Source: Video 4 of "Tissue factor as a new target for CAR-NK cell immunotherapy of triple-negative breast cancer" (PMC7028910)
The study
The author makes human NK92MI cells carrying a chimeric antigen receptor (CAR) against tissue factor, a surface protein on breast cancer cells, and tests them on cancer cells in culture and in mice.

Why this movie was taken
It is a no-CAR control. NK-GFP cells (NK92MI with CD16, transduced with a lentivirus encoding GFP but no CAR) were added at 10:1 to breast cancer cells seeded the day before (1,000 per well, 96-well plate). The target is most likely the mouse line 4T1, inferred from video order; the other line used was human MDA-MB-231. Single panel: grey transmitted light with green overlay. Green is GFP, carried by the NK cells; the paper mentions no label on the cancer cells in this assay. IncuCyte images every 2 h; printed clock day 0, 0:00 to day 3, 4:00. Field 1.70 x 1.27 mm; scale bar 300 µm.

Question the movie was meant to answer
What happens to the cancer cells and the NK cells over three days when the NK cells carry no CAR?

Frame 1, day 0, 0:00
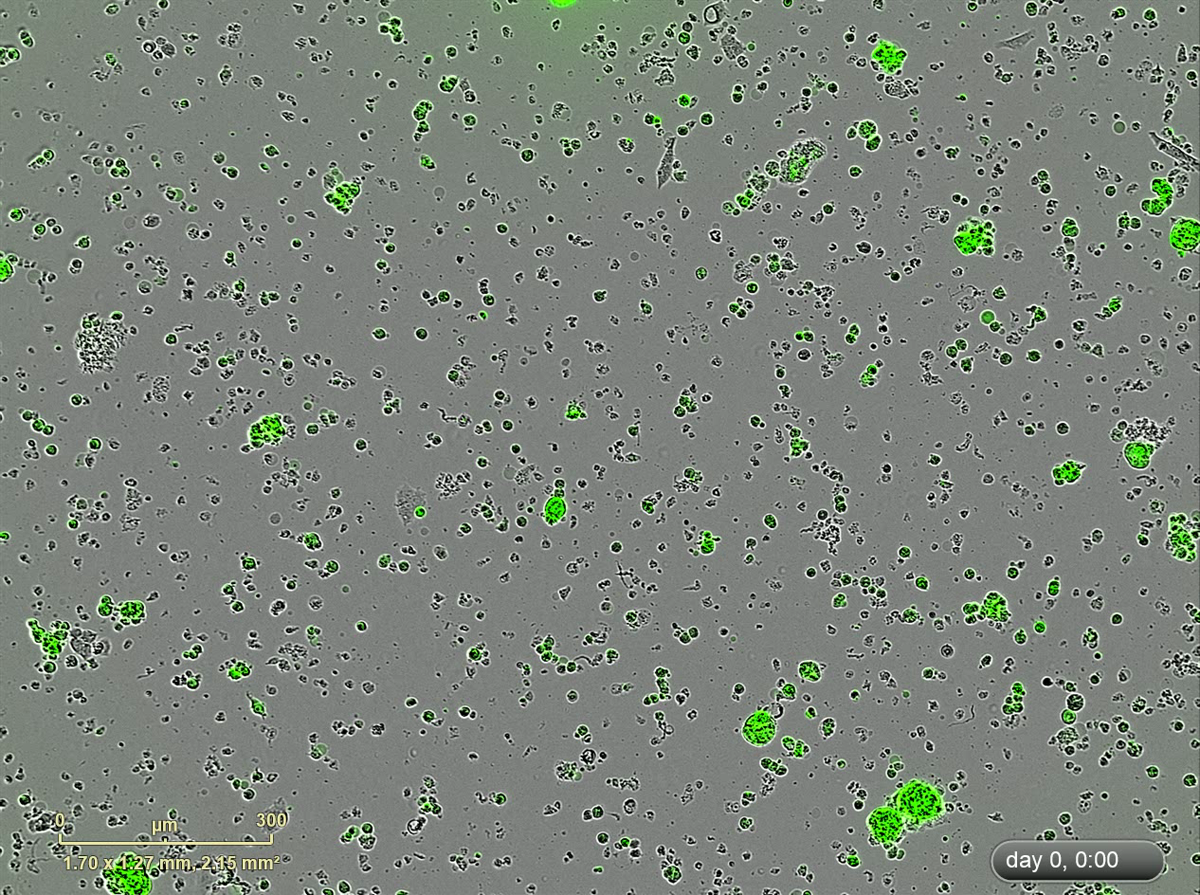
This co-culture tests how much of a killer cell's effect on tumour cells remains without a CAR. NK92MI cells are a human NK line that makes its own IL-2, and they normally multiply in suspension as aggregates (PMC11555828). NK cells kill by touch: when activating signals outweigh inhibitory ones at a contact, they release perforin and granzymes. Here, recognition must rely on natural receptors, because there is no CAR and CD16 needs an antibody, none of which is mentioned. If the targets are mouse 4T1, human receptors may also match their ligands poorly. The targets should attach, spread and divide, so survivors should become spreading colonies.

At the start, the NK cells greatly outnumber recognisable tumour cells. GFP marks single round cells and compact clusters up to roughly 60 µm across, probably carried over from suspension culture. Only about five unlabelled cells are clearly spread on the plastic, most of them spindle-shaped and toward the upper edge, one faint and flat near the lower edge; one already has a weakly GFP-positive cell at its side. About 70 tumour cells would be expected in this area from the seeding, so others may be rounded, hidden or lost. Many small unlabelled bodies and granular clumps look like debris or dying cells, but could include dim NK cells. Since this is the first frame, none of that death can be credited to NK attack.

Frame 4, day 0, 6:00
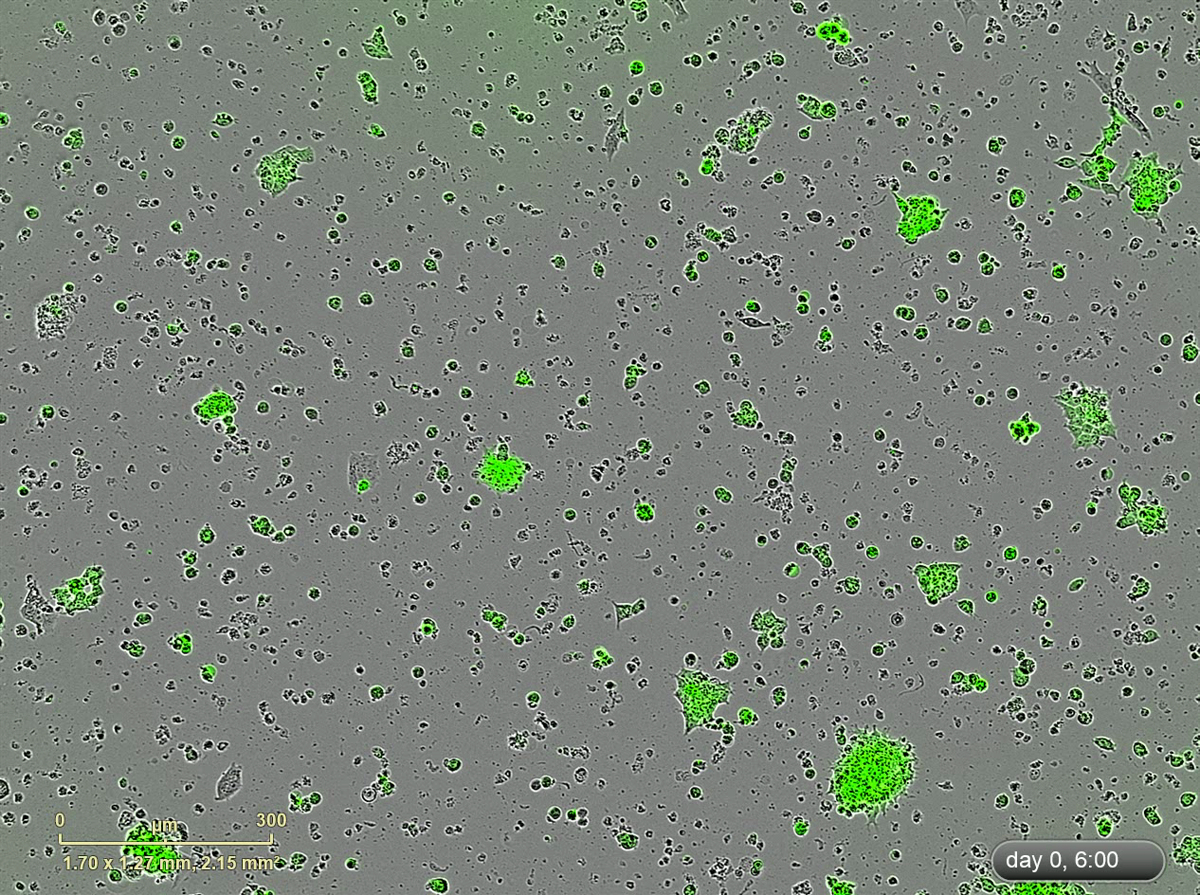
Over six hours the GFP-positive cells stick to one another and their clusters then flatten onto the plastic. Two neighbouring GFP-bright clusters fuse within two to four hours, and the joined mass stays smooth at four hours before spreading to over 100 µm with a spiky rim by six. Other clusters follow, some already ragged by two hours. The spikes suggest actin-driven protrusions and integrin adhesion. This is too fast for division to explain much of the growth; merging, recruitment and flattening fit better, and GFP dims in one cluster as it thins out. Tumour cells hidden beneath could also help to anchor a cluster.

Contact is not yet producing obvious killing. The spindle-shaped cells near the upper edge remain spread, including those now touched by a strand of GFP-positive cells. A flat, unlabelled cell keeps a GFP-positive cell at its edge throughout without visibly rounding up, and the flat cell near the lower edge also stays spread. No clearly new spread target appears, so attachment of further tumour cells is not evident. Six hours is too short to rule out slow killing.

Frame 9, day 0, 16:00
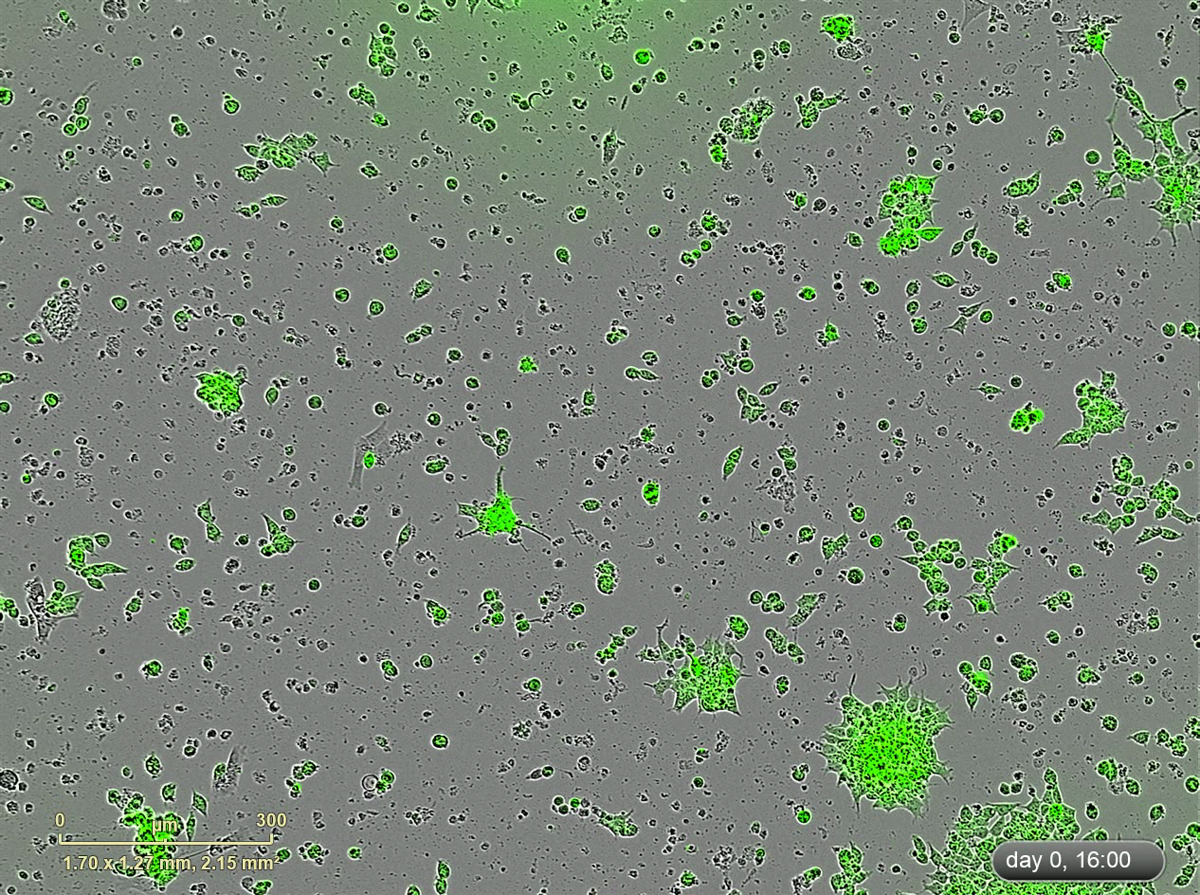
The GFP-positive cells shift from suspension-like clumps towards an adherent, exploratory state. The largest whole cluster fans out to roughly 170 µm, with a GFP-bright core and a dimmer, spiky fringe, as expected if cells crawl out from a piled-up centre. A broader sheet at the lower edge, which starts from GFP-bright clumps, advances about 125 µm into the field. Many single cells turn from round to teardrop or spindle-shaped, suggesting actin-driven polarisation, and one compact GFP-bright cluster extends processes tens of micrometres long. NK-92 cells double in just under 30 hours (PMC12191011), so division may add some cells, but spreading and recruitment still fit better.

The first likely tumour-cell losses follow contact. Near the upper right, GFP-positive cells climb along the two spindle-shaped cells; by 10:00–12:00 one is a clump of round bodies with radiating fibres, and by 14:00 the other is reduced to thin strands. Natural killing fits this, although retraction or spontaneous death would look similar. The flat cell carrying a GFP-positive cell stretches to about 100 µm by 14:00, then contracts to roughly 55 µm by 16:00 while staying attached. The flat cell near the lower edge gains a GFP-positive neighbour and remains spread. No unlabelled tumour colony is clearly expanding.

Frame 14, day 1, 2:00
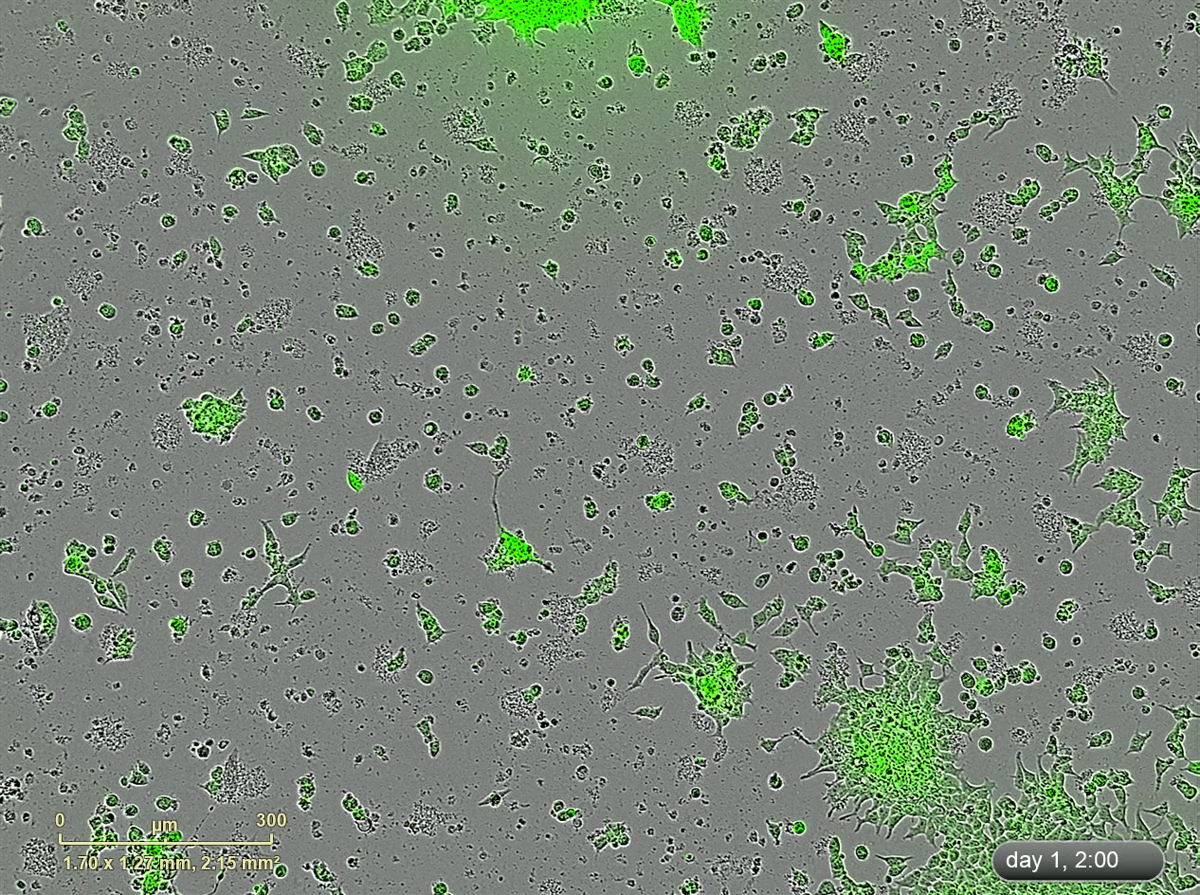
The GFP-positive population goes on spreading, and large clusters now join into sheets. The largest whole cluster widens to roughly 240 µm and meets the sheet beside it as separate spindle-shaped cells appear at their margins; another opens into an arc, then a strand. At the upper edge, an intensely GFP-positive mass crawls into view from about 18:00 and reaches some 60 µm into the field, with a second lobe beside it. The process-bearing cluster shifts about 50 µm away from the cells at its far end, drawing its process into a thread of nearly 100 µm. Such flat, polygonal cells are unusual for NK-92, so these sheets may not be purely NK cells.

Unlabelled granular patches grow out of small clumps from about 16:00–18:00, several widening from roughly 25 to 55–60 µm by 0:00–2:00. Many arise where no intact cell stood, so expanding microbial colonies or gathering debris fit better than cells falling apart. One patch spreads over the margin of the flat cell near the lower edge.

The flat cell with the attached GFP-positive cell stays extended until 18:00, rounds up by 20:00, and then sits as a compact body among small dark fragments. Delayed killing is likely but unproven, because detachment could look the same.

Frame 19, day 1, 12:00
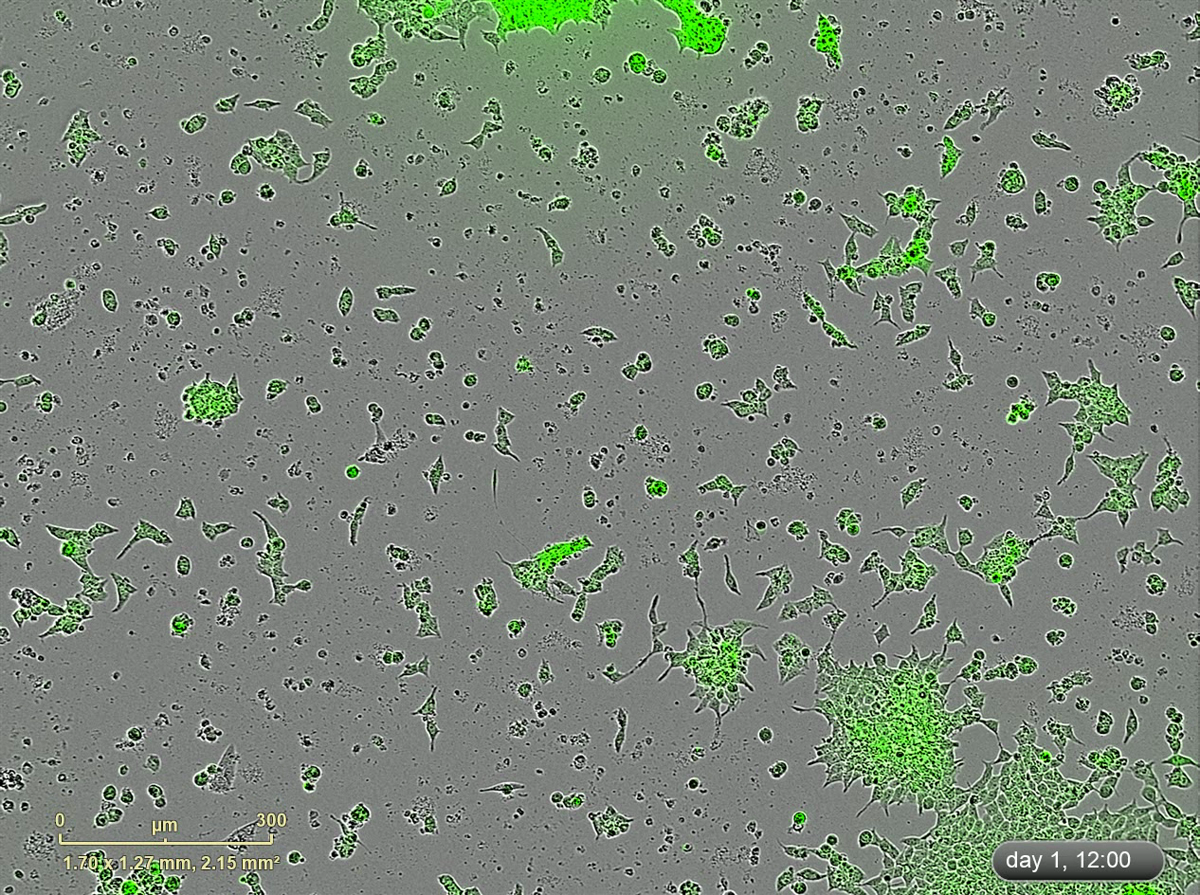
The co-culture moves from gathering loose, granular material to consolidating its adherent patches. Most of the granular patches shrink and fade in place by about 8:00, and some vanish as GFP-positive cells crawl onto them, so both dispersal and collection by neighbours are possible. The flat cell near the lower edge emerges intact by 6:00 from beneath the patch that covered part of it, so those granules were not its own remains. By contrast, the other flat cell that carried a GFP-positive cell is broken into a cluster of round, bright-rimmed bodies with faint GFP among them by 10:00–12:00. That looks like apoptotic fragmentation, possibly after natural killing, though dying without NK attack or small round cells gathering there would look similar.

The largest whole cluster has nearly stopped widening, while the sheet beside it fills its gaps into a tightly packed, cobblestone-like layer with weak GFP. That epithelial look is not typical of NK-92. Tumour cells that picked up vector, or another adherent GFP-positive cell type carried in with the NK preparation, could explain it; shape alone cannot decide. The process-bearing cluster lets its long thread thin almost to nothing and fans out as its GFP-bright part elongates across dimmer, flattened cells.

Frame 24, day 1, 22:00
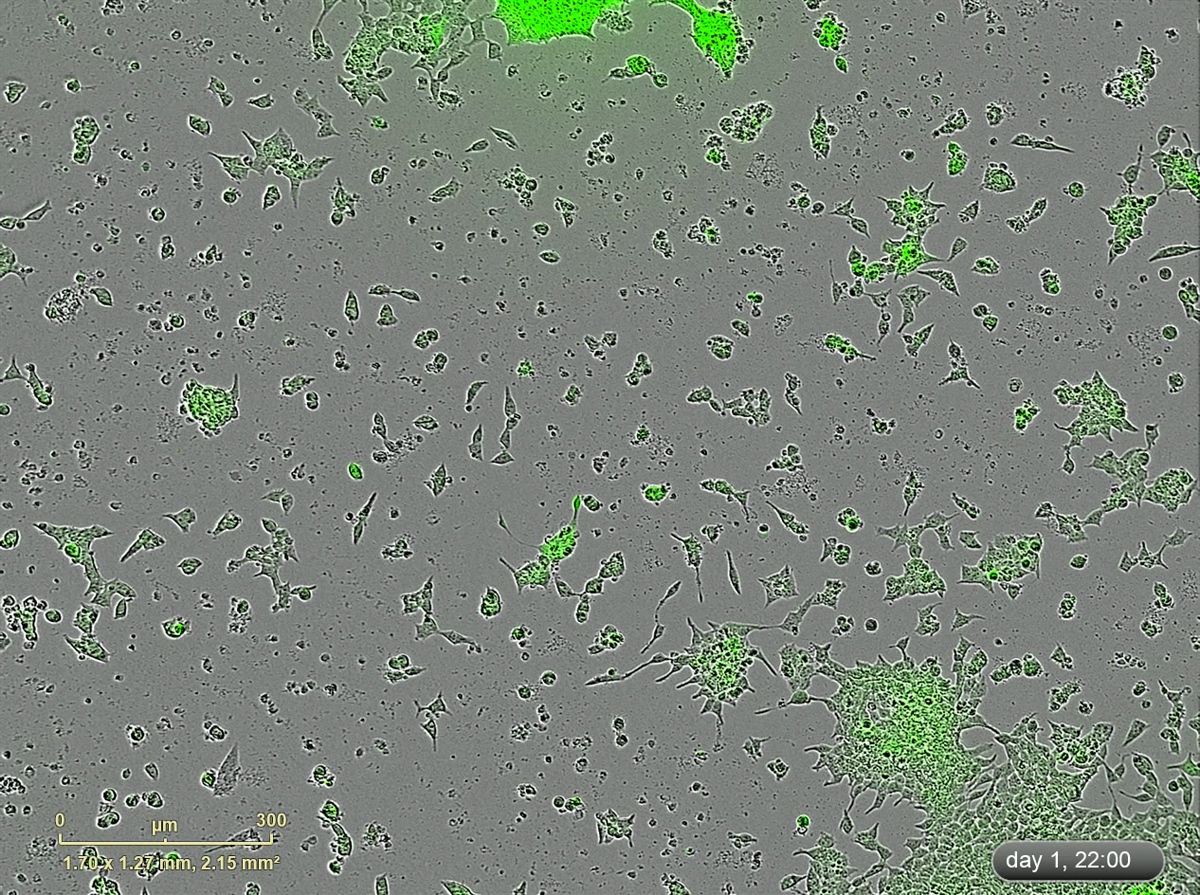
The adherent population is now remodelling more than expanding. The largest cluster stays near 250 µm including its spikes, but it closes much of the gap to the cobblestone-like sheet and makes contact with a small patch on its other side. Crowding and stronger cell-cell adhesion could explain this, with crawling cells filling gaps rather than pushing outward. The intensely GFP-positive mass at the upper edge likewise advances little, although its side lobe lengthens by roughly 20 µm and a weakly labelled sheet fills in beside it. GFP in the largest cluster falls mainly in one step by 16:00, when the whole field dims too, so an imaging effect is more likely than lower expression.

A spiky cluster next to the largest one gains a lasting bridge of elongated cells toward its neighbours by 16:00. Nearby, the cluster that had drawn out the long thread swings its strongly GFP-positive part round and sends out a narrow process roughly 60 µm long, a directional movement that suggests actin-driven protrusion.

Killing still shows no clear wave. The flat, triangular, unlabelled cell near the lower edge survives with a GFP-positive cell at its side for more than a day, and many scattered cells stay spread, yet no unmistakable new tumour colony appears. Contact here can thus be tolerated for a long time.

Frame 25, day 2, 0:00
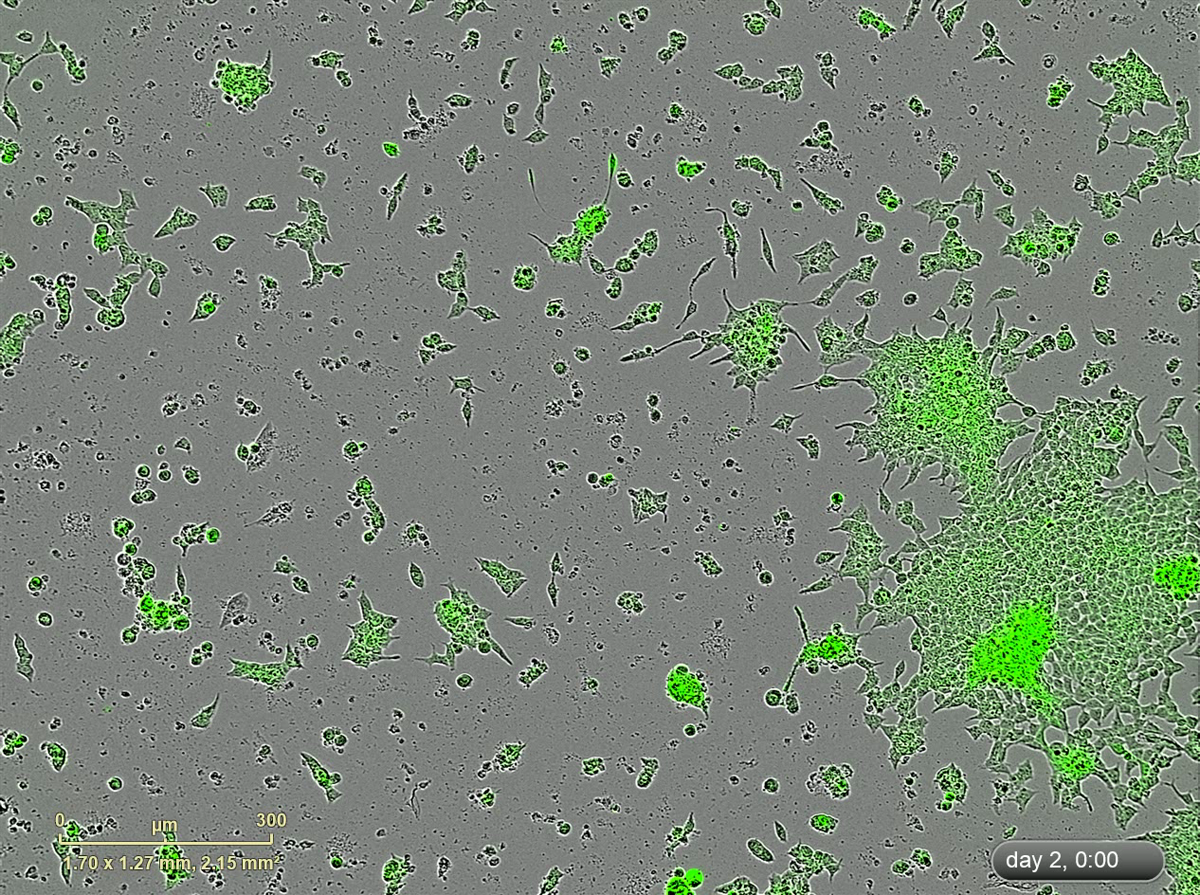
The co-culture changed little in two hours. The field has jumped about 460 µm along the well, so the newly seen cells were there already and are not sudden growth. Cells present in both views keep their arrangement: the largest cluster stays about 250 µm wide and joined to the cobblestone-like layer, and the spiky cluster beside it keeps its long arms. The triangular unlabelled cell remains spread, now with GFP-positive and small dark bodies at its edge. The largest cluster's core looks about half as bright again as soon as the view moves, too fast for new GFP, so its earlier step down was probably imaging rather than lost expression.

The new area shows that the layer is over 400 µm across, with hundreds of packed polygonal cells. That is probably too many for one tumour cell's progeny in two days, so merged patches and seeded clumps fit better. Weak GFP runs through it, which suits descendants of the GFP-positive clumps that spread early, but tumour cells carrying vector or mixed in remain possible. GFP-intense islands roughly 100–150 µm long border weakly labelled neighbours, perhaps as high-expressing clones or piled cells. No gap or dying rim surrounds them, giving no sign of local killing. The layer's identity remains unresolved, but if it is tumour, substantial survival is likely.

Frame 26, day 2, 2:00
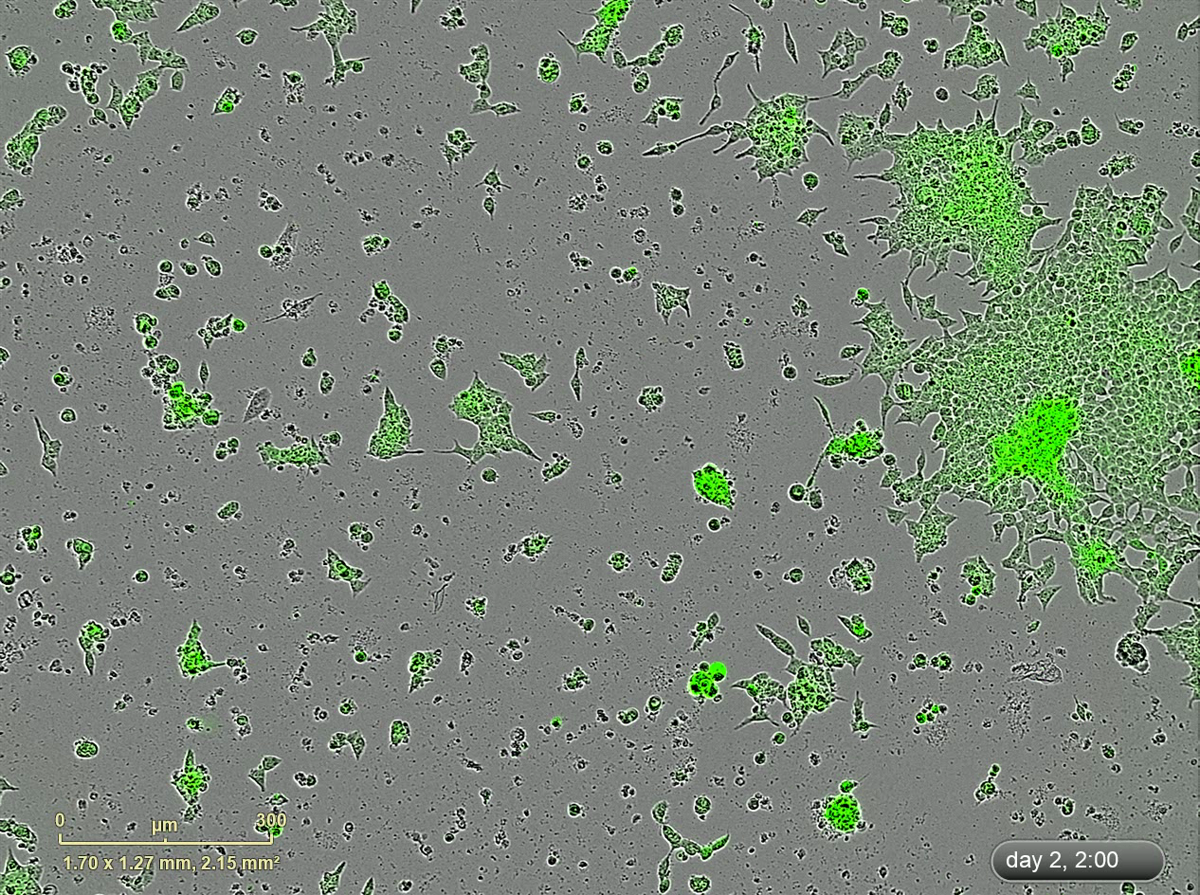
The co-culture changed little in these two hours, and the tightly packed layer shows no sign of being breached. The field has moved again, by about 290 µm along the well, but cells present in both views keep their relations. The strongly GFP-positive island stays the same size and shape within the layer, and its polygonal neighbours remain packed without a gap or ring of debris. If those neighbours are tumour cells, close contact with this island is not killing them on this timescale.

Outside the layer, a small patch changes from a many-pointed outline to a triangle with one long process reaching toward its neighbour, suggesting actin-driven protrusion in one direction. The triangular, weakly labelled or unlabelled cell survives. A bubbly, rounded mass near the newly exposed edge of another sheet may be dying, but its earlier position was hidden, so neither timing nor NK attack can be inferred.

